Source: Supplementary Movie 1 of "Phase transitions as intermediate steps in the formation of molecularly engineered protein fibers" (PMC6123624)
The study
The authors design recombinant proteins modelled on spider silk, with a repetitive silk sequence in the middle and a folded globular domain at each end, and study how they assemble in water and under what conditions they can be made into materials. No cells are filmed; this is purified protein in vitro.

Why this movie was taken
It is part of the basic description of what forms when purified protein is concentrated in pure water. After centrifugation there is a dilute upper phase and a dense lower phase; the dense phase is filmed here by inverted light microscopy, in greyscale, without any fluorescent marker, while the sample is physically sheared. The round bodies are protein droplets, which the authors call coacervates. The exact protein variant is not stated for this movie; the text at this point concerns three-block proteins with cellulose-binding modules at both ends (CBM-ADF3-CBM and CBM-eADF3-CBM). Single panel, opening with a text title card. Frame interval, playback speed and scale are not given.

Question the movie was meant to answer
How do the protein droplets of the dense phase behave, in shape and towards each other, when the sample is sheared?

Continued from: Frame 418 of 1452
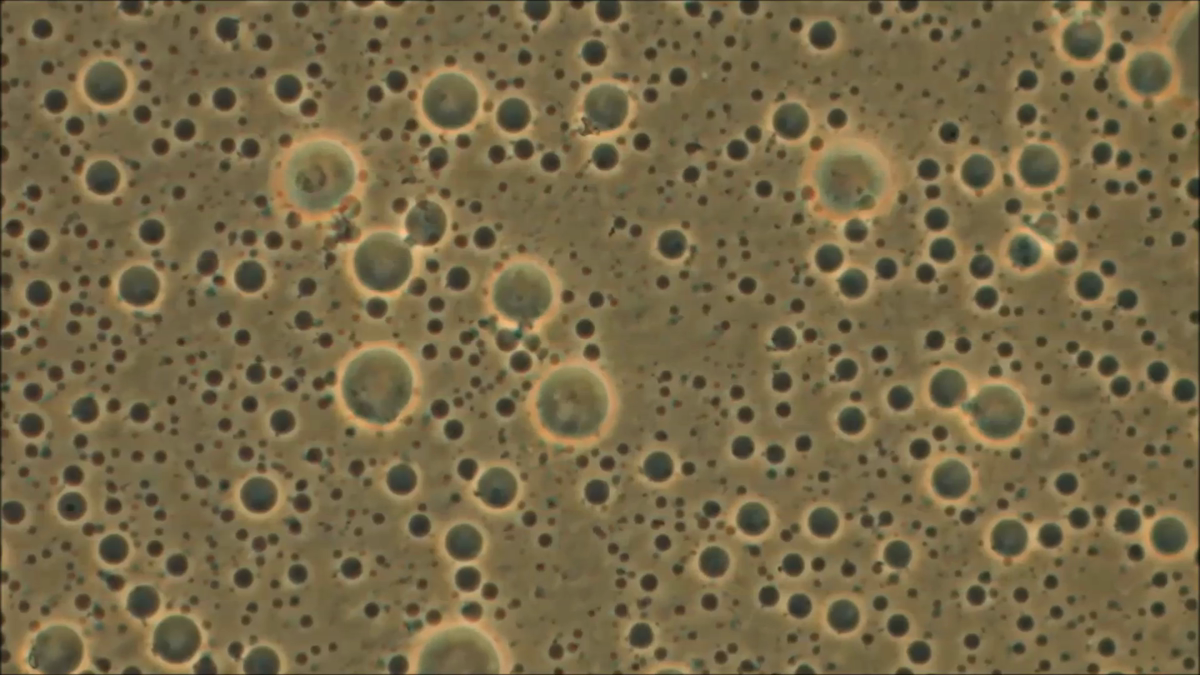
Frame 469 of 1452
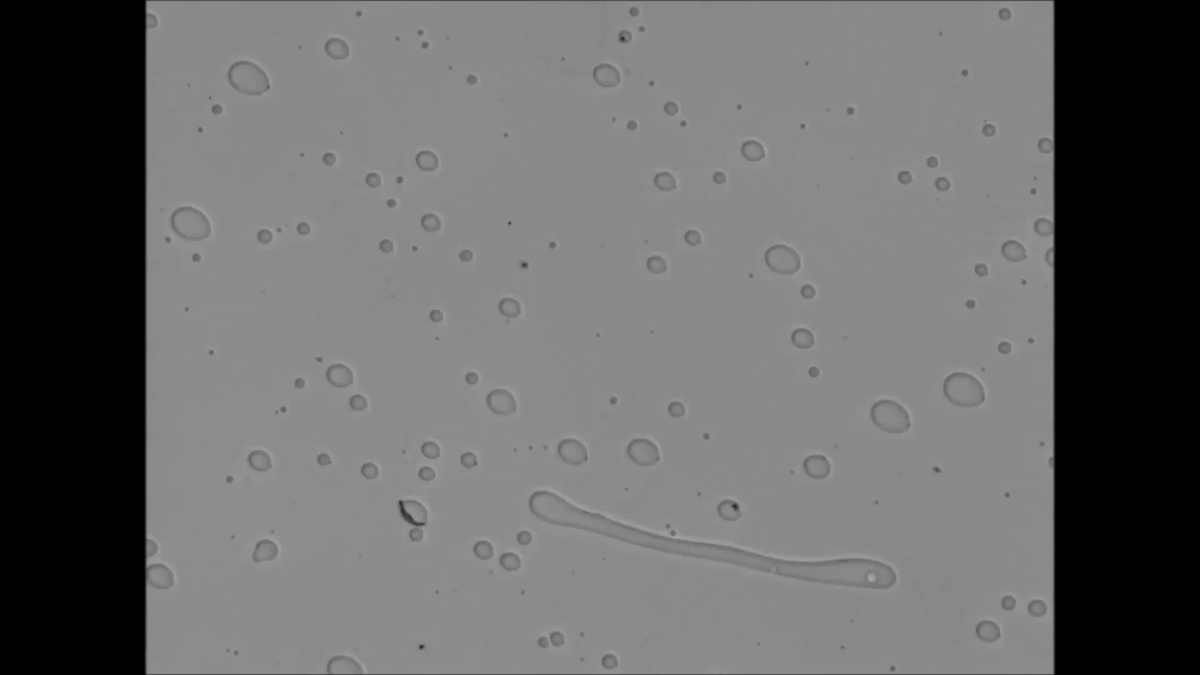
The protein is now shown in a new clip, so nothing here continues from the earlier droplets. The caption announces shear deformation, thread formation, break-up and satellite droplets, of which only deformation and a thread are visible yet. The larger droplets are ovals with a shared tilt, while the smallest stay nearly round. This fits a flow pulling on liquid droplets: interfacial tension resists less strongly as radius grows, so large droplets deform first. Several ovals taper at the same end, so drag on droplets partly stuck to the glass is another possibility.

One long thread, with swollen ends and a narrower middle, was probably drawn from a much larger droplet, although its formation was not seen. Its smooth outline fits cohesive fluid. The bulbous ends suggest that interfacial tension is already pulling protein back from the tips, but one frame cannot show whether the thread is stretching or retracting. A small inclusion in one end may be trapped dilute phase.

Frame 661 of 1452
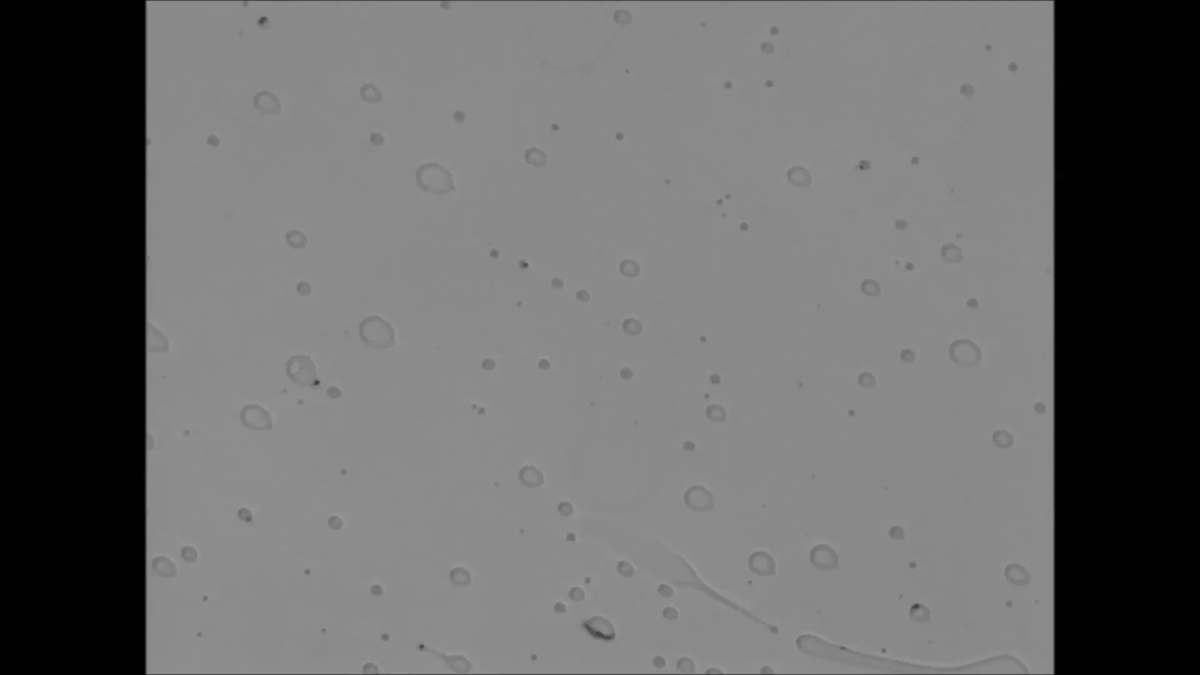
The protein thread stretches, thins at one neck and breaks, so flow is now overcoming the cohesion of this liquid. Its trailing end lags the drifting droplets and blurs, probably because it rises into another flow layer. The neck first forms near that end, lengthens gradually, and has separated by the last frame. Stretching thus dominated, rather than the tip retraction I suggested earlier. As the neck narrows, interfacial tension can also squeeze protein out of it.

The two pieces differ: the leading one has a blunt, rounded end, as expected if tension pulls it back, whereas the trailing one keeps a long, fine tail. That tail may still be under pull or pinned at the small dark body on its tip, which could instead be a satellite droplet; no clear satellites are visible otherwise.

Many droplets shift together, keeping their spacing and tilted, tapered shapes. This favours adhesion to a moving glass surface, though movement of the stage would look similar.

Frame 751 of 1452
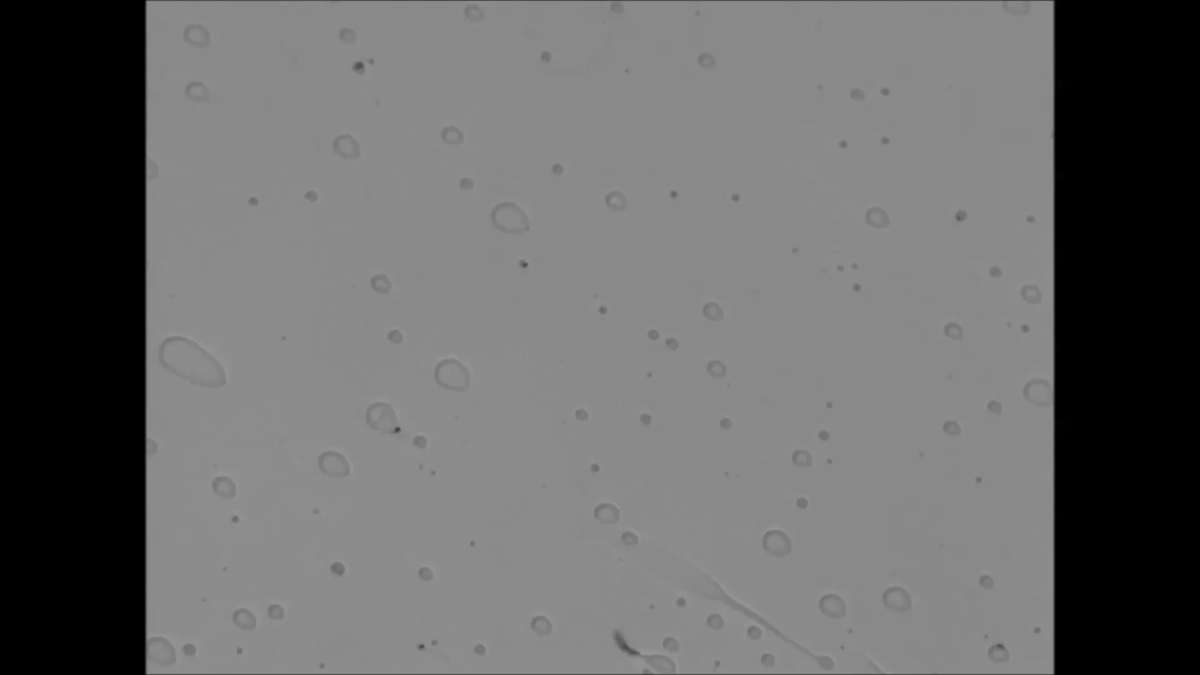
The trailing piece of broken thread is still being drawn out while its free end gathers into a bead. Its blurred rear lags behind the droplets, and the tail between them lengthens as the small body at its tip becomes a distinct rounded blob. Interfacial tension is probably pulling protein back from the tip, so I now doubt that the tip was pinned. The bead remains attached, so it is a possible future satellite, not a completed one.

Near the lower edge, a droplet carrying dark material begins to neck: the dark part moves briefly and then stops, while the droplet travels on, joined by a narrowing bridge. The dark part probably caught on the opposite surface. Most droplets keep their spacing and tapered shapes as they move together past it. This contrast makes relative motion of two glass surfaces more likely than simple stage movement. A large, strongly elongated droplet entering at the left fits easier deformation of larger bodies.

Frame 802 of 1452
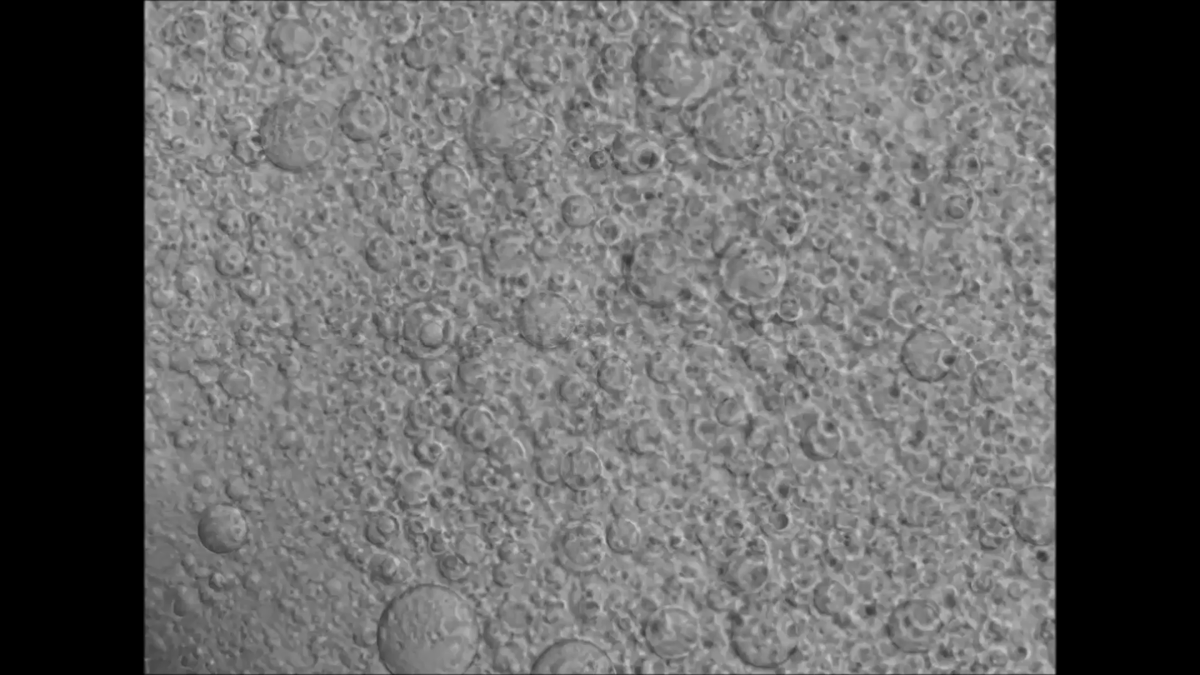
The protein is now in a new, far more crowded sample, so the fate of the stretched thread and its bead is unknown. The caption says a needle tip will draw the droplets into fluid threads that relax back to round or oval shapes. Neither has been seen yet.

Here the droplets range from tiny to very large and lie packed across several depths, yet nearly all clear outlines are round. This fits a liquid near rest, with interfacial tension dominating before strong agitation. Survival of so many close neighbours again suggests that water films delay fusion, though stacked droplets would look similar. Small rings inside several large droplets could be overlapping neighbours or trapped dilute phase. In so dense a sample, some round bodies could even be water-rich drops within protein; without a label, contrast alone cannot settle this.

Toward the lower left, the droplets are mostly finer and the field darkens, perhaps from the needle's shadow. Crowding should let a moving tip drag many droplets together.

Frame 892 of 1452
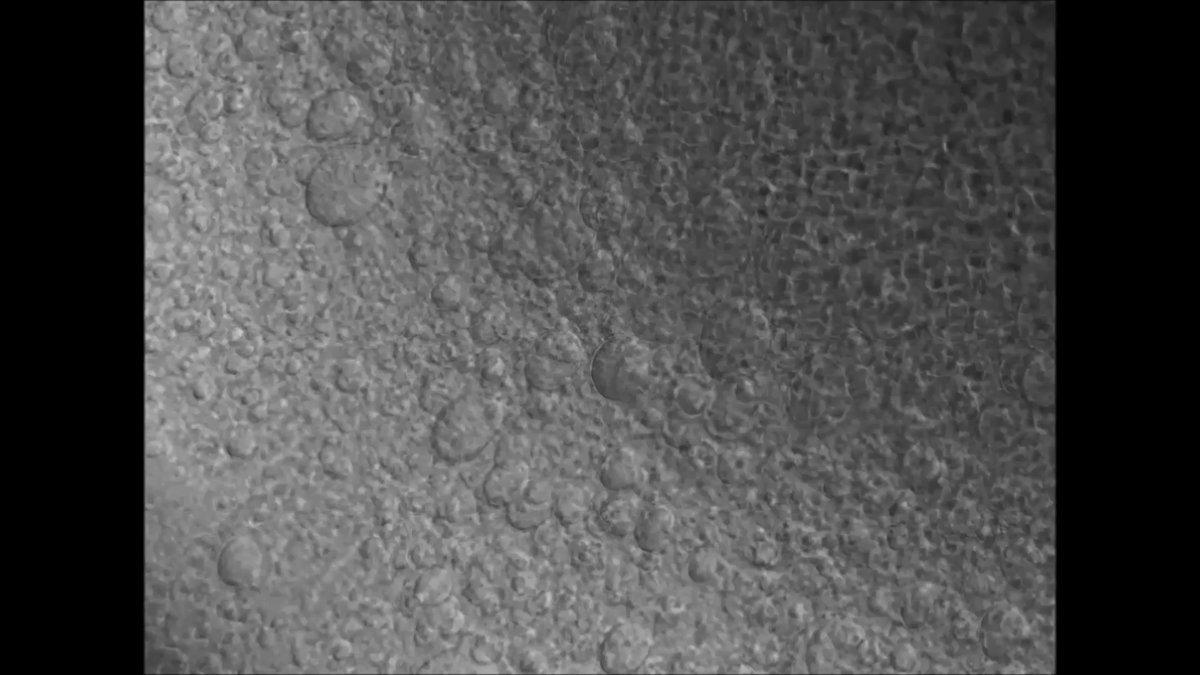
The droplets stay near rest for most of this interval, then are abruptly displaced near the end, most likely as the needle arrives and pushes fluid ahead of it. A broad shadow now covers the upper right, and the large droplets no longer keep their earlier arrangement. Several clear of the shadow are oval or flattened rather than round. Liquid droplets should yield this way when flow and crowded neighbours press on them faster than interfacial tension can restore a sphere, but no threads are visible yet.

Before this, small droplets and inner rings changed abruptly while most large droplets kept their places. Some may have merged, but a focus shift or cut in time would look similar, so I count no fusions.

Beneath the shadow, a mesh of short bright edges replaces most round outlines. Droplets could be squeezed together like foam there, though the blocked light also alters contrast. The earlier lower-left darkening barely moved, so it was probably not this needle.

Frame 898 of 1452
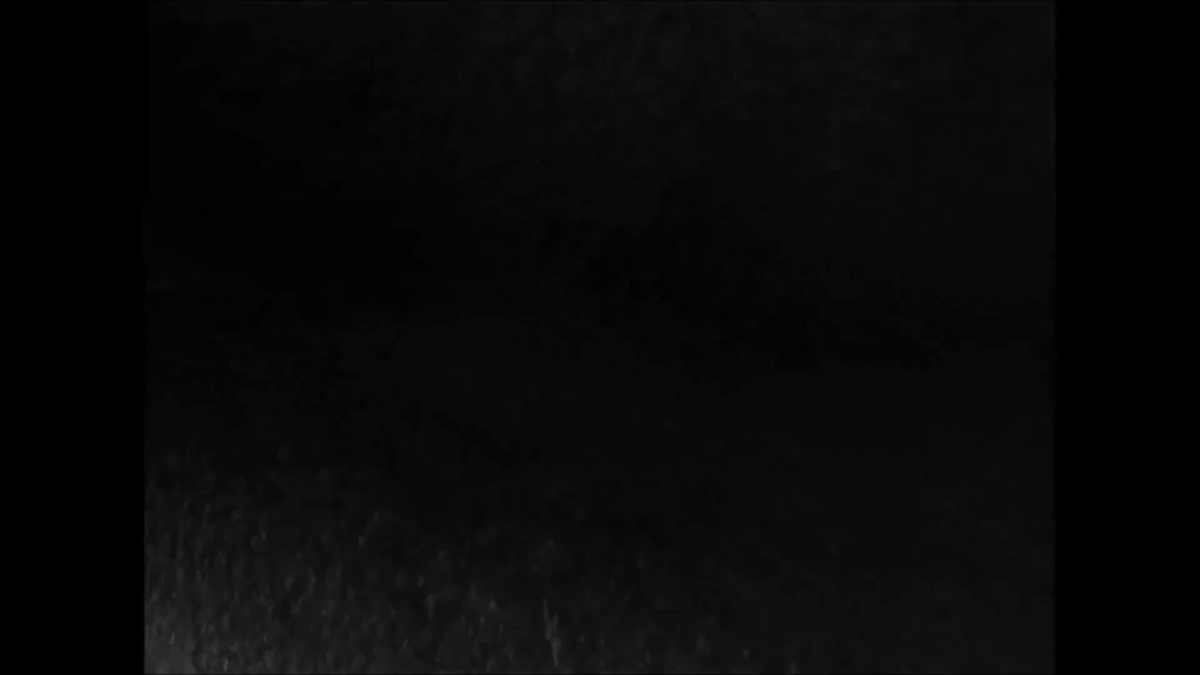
The needle has probably moved over the droplets, blocking most of the light, so the protein's response is largely hidden. The shadow sweeps from the upper right across nearly the whole sample within a few frames. As it advances, the mesh of short bright edges spreads with it, even to places where a large droplet toward the lower left is still faintly visible close to its earlier position. I therefore correct my earlier suggestion: the mesh is probably mostly droplet edges lit obliquely as the needle cuts the light, with little evidence of foam-like squeezing.

At the still-lit lower left, small bodies and a short bright streak share a roughly common direction. Flow around the needle could be drawing liquid droplets out that way, but slanting light could also make round droplets look elongated, so I count no threads yet. The real test comes when light returns: liquid protein drawn out by the tip should appear as threads that then shorten and round up.

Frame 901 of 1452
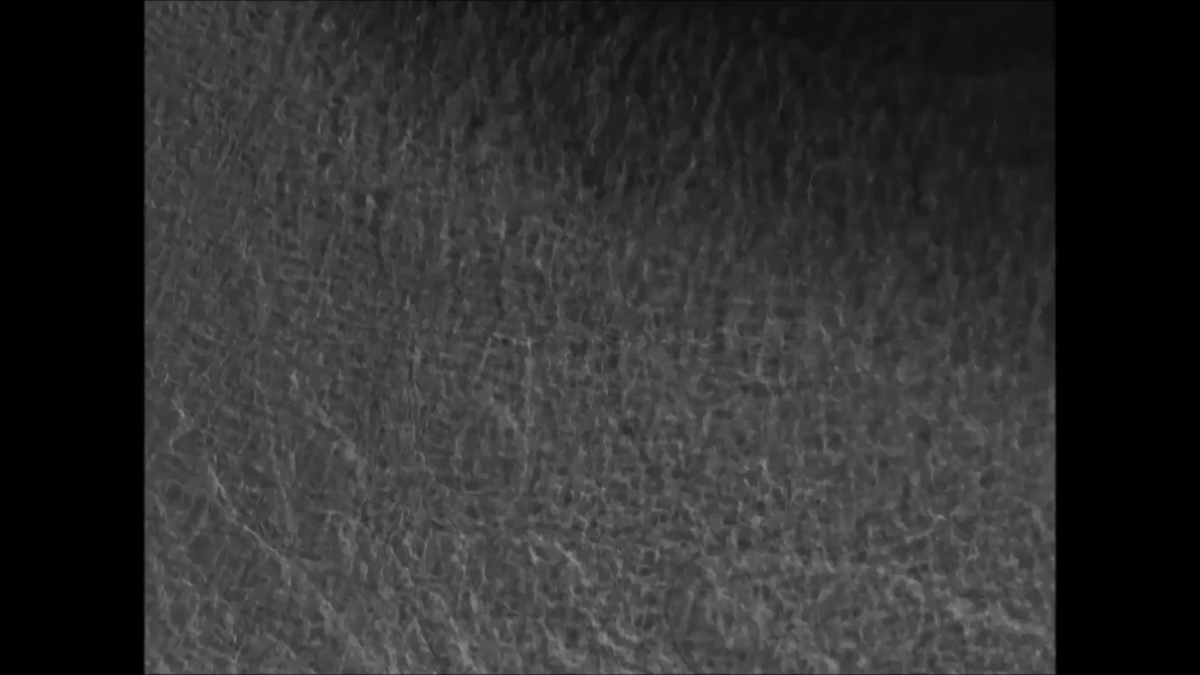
The needle has moved mostly clear, and the crowded protein now looks like a fine, streaky mesh rather than packed round droplets. This is the first sign here that agitation may have drawn liquid protein into threads. Light returns within about two frames, leaving shadow only at the upper right. Short streaks run steeply near that shadow, and a longer, thin line slants across the lower left. Such local alignment fits flow around a moving tip that stretches droplets faster than interfacial tension can round them.

Even so, the deformation itself was hidden by the dark, and the mesh could partly be the edges of many small or out-of-focus droplets under still uneven light. The large round outlines seen before the needle arrived are almost all gone, so those droplets were stretched, broken up, swept away or moved out of focus. Only the longer line is a good thread candidate. If these are fluid threads, they should shorten and round up once flow stops; no relaxation is visible yet.

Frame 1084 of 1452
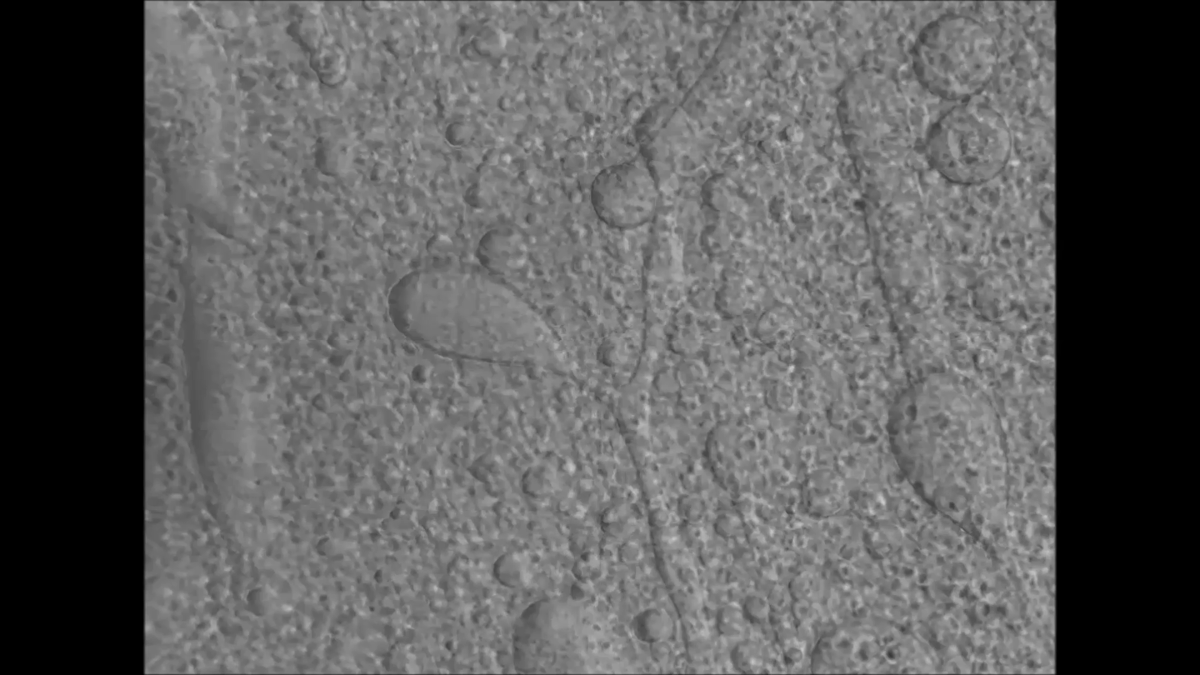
The silk protein relaxes after the needle passes. As light returns, long, smooth threads slant through a background of small droplets and soon swing to a steep course, so agitation did draw out liquid protein and residual flow still turned it, though the drawing itself was hidden. These threads are far wider and longer than the short streaks seen earlier, so most of that mesh was probably small droplets rather than threads.

Left of centre, a curved, sausage-shaped body straightens, then shortens and thickens into a teardrop. At the right, a thread gathers into a bulb while its upper end retracts, blunt and rounded. A thinner thread beside the central one does the same: its upper end rounds off and draws back, its lower part narrows, and it is largely gone by mid-interval, although it may also leave the plane of focus. Interfacial tension is probably pulling protein from narrow parts into wider bodies. The teardrop's tail meets the central thread, and the thread, nearly straight at first, kinks toward it, so the two probably joined and pulled on each other.

Relaxation is incomplete: the central thread remains drawn out, and at the left edge two broad, long bodies come into view, the tip of one overlapping the end of the other. Size, viscosity, crowding or residual drift could all slow it. Adjacent round droplets stay unfused.

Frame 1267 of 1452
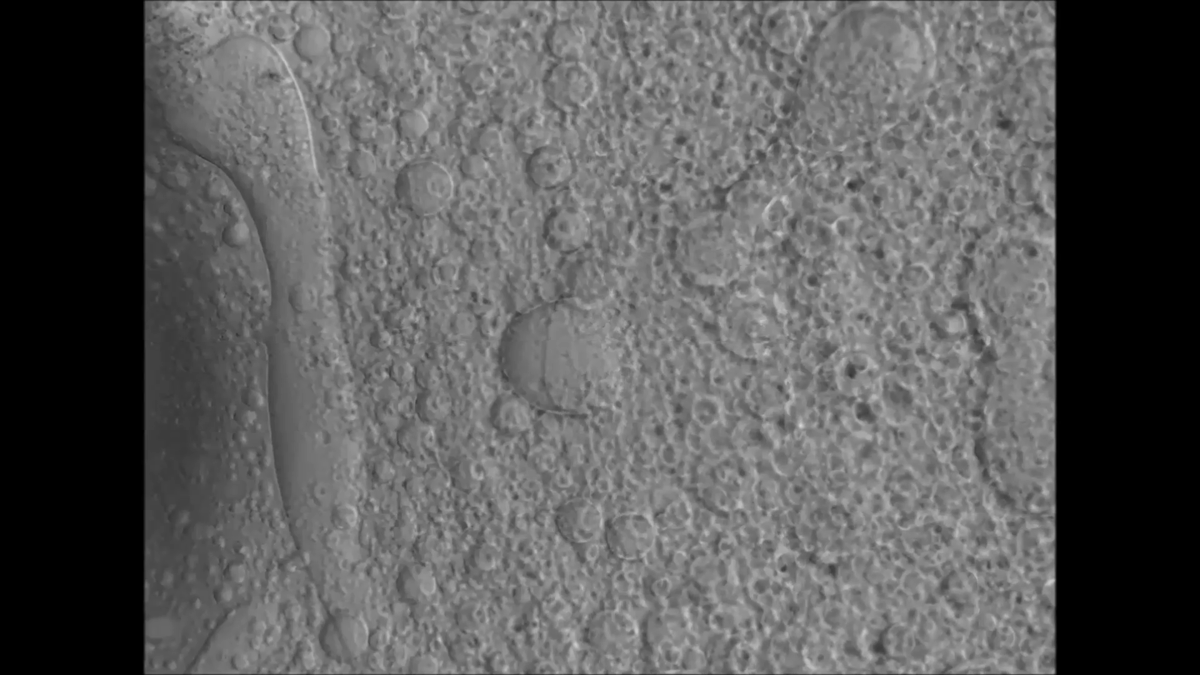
Interfacial tension keeps pulling the stretched protein back toward round shapes, giving the clearest relaxation so far. The teardrop left of centre draws in its tail, shortens to an oval and is nearly round by mid-interval, then hardly changes. Relaxation slows as excess surface disappears, as expected for a viscous liquid; a set gel would probably have kept its drawn-out shape.

The central thread comes apart. Its upper part gathers into a large bulb with a tapering tail that ends in a bead beside a round droplet. Below the bead, a swollen stretch shortens into a separate round droplet while the protein on either side thins away. This fits break-up driven by interfacial tension, although a focus change early on hides part of it.

At the left, the two overlapping bodies lose the boundary between them and become one long, bent body with a kink that smooths out, probably an end-to-end fusion. Its length is therefore partly a product of joining, not only of unrelaxed stretching. At the right edge, the bulb and its blunt thread shorten by roughly a third and their waist fills, so that large body relaxes too, though it stays elongated. Greater size should slow rounding in both; crowding or contact with glass may add to it. The droplets drift together, so residual flow or stage motion continues.

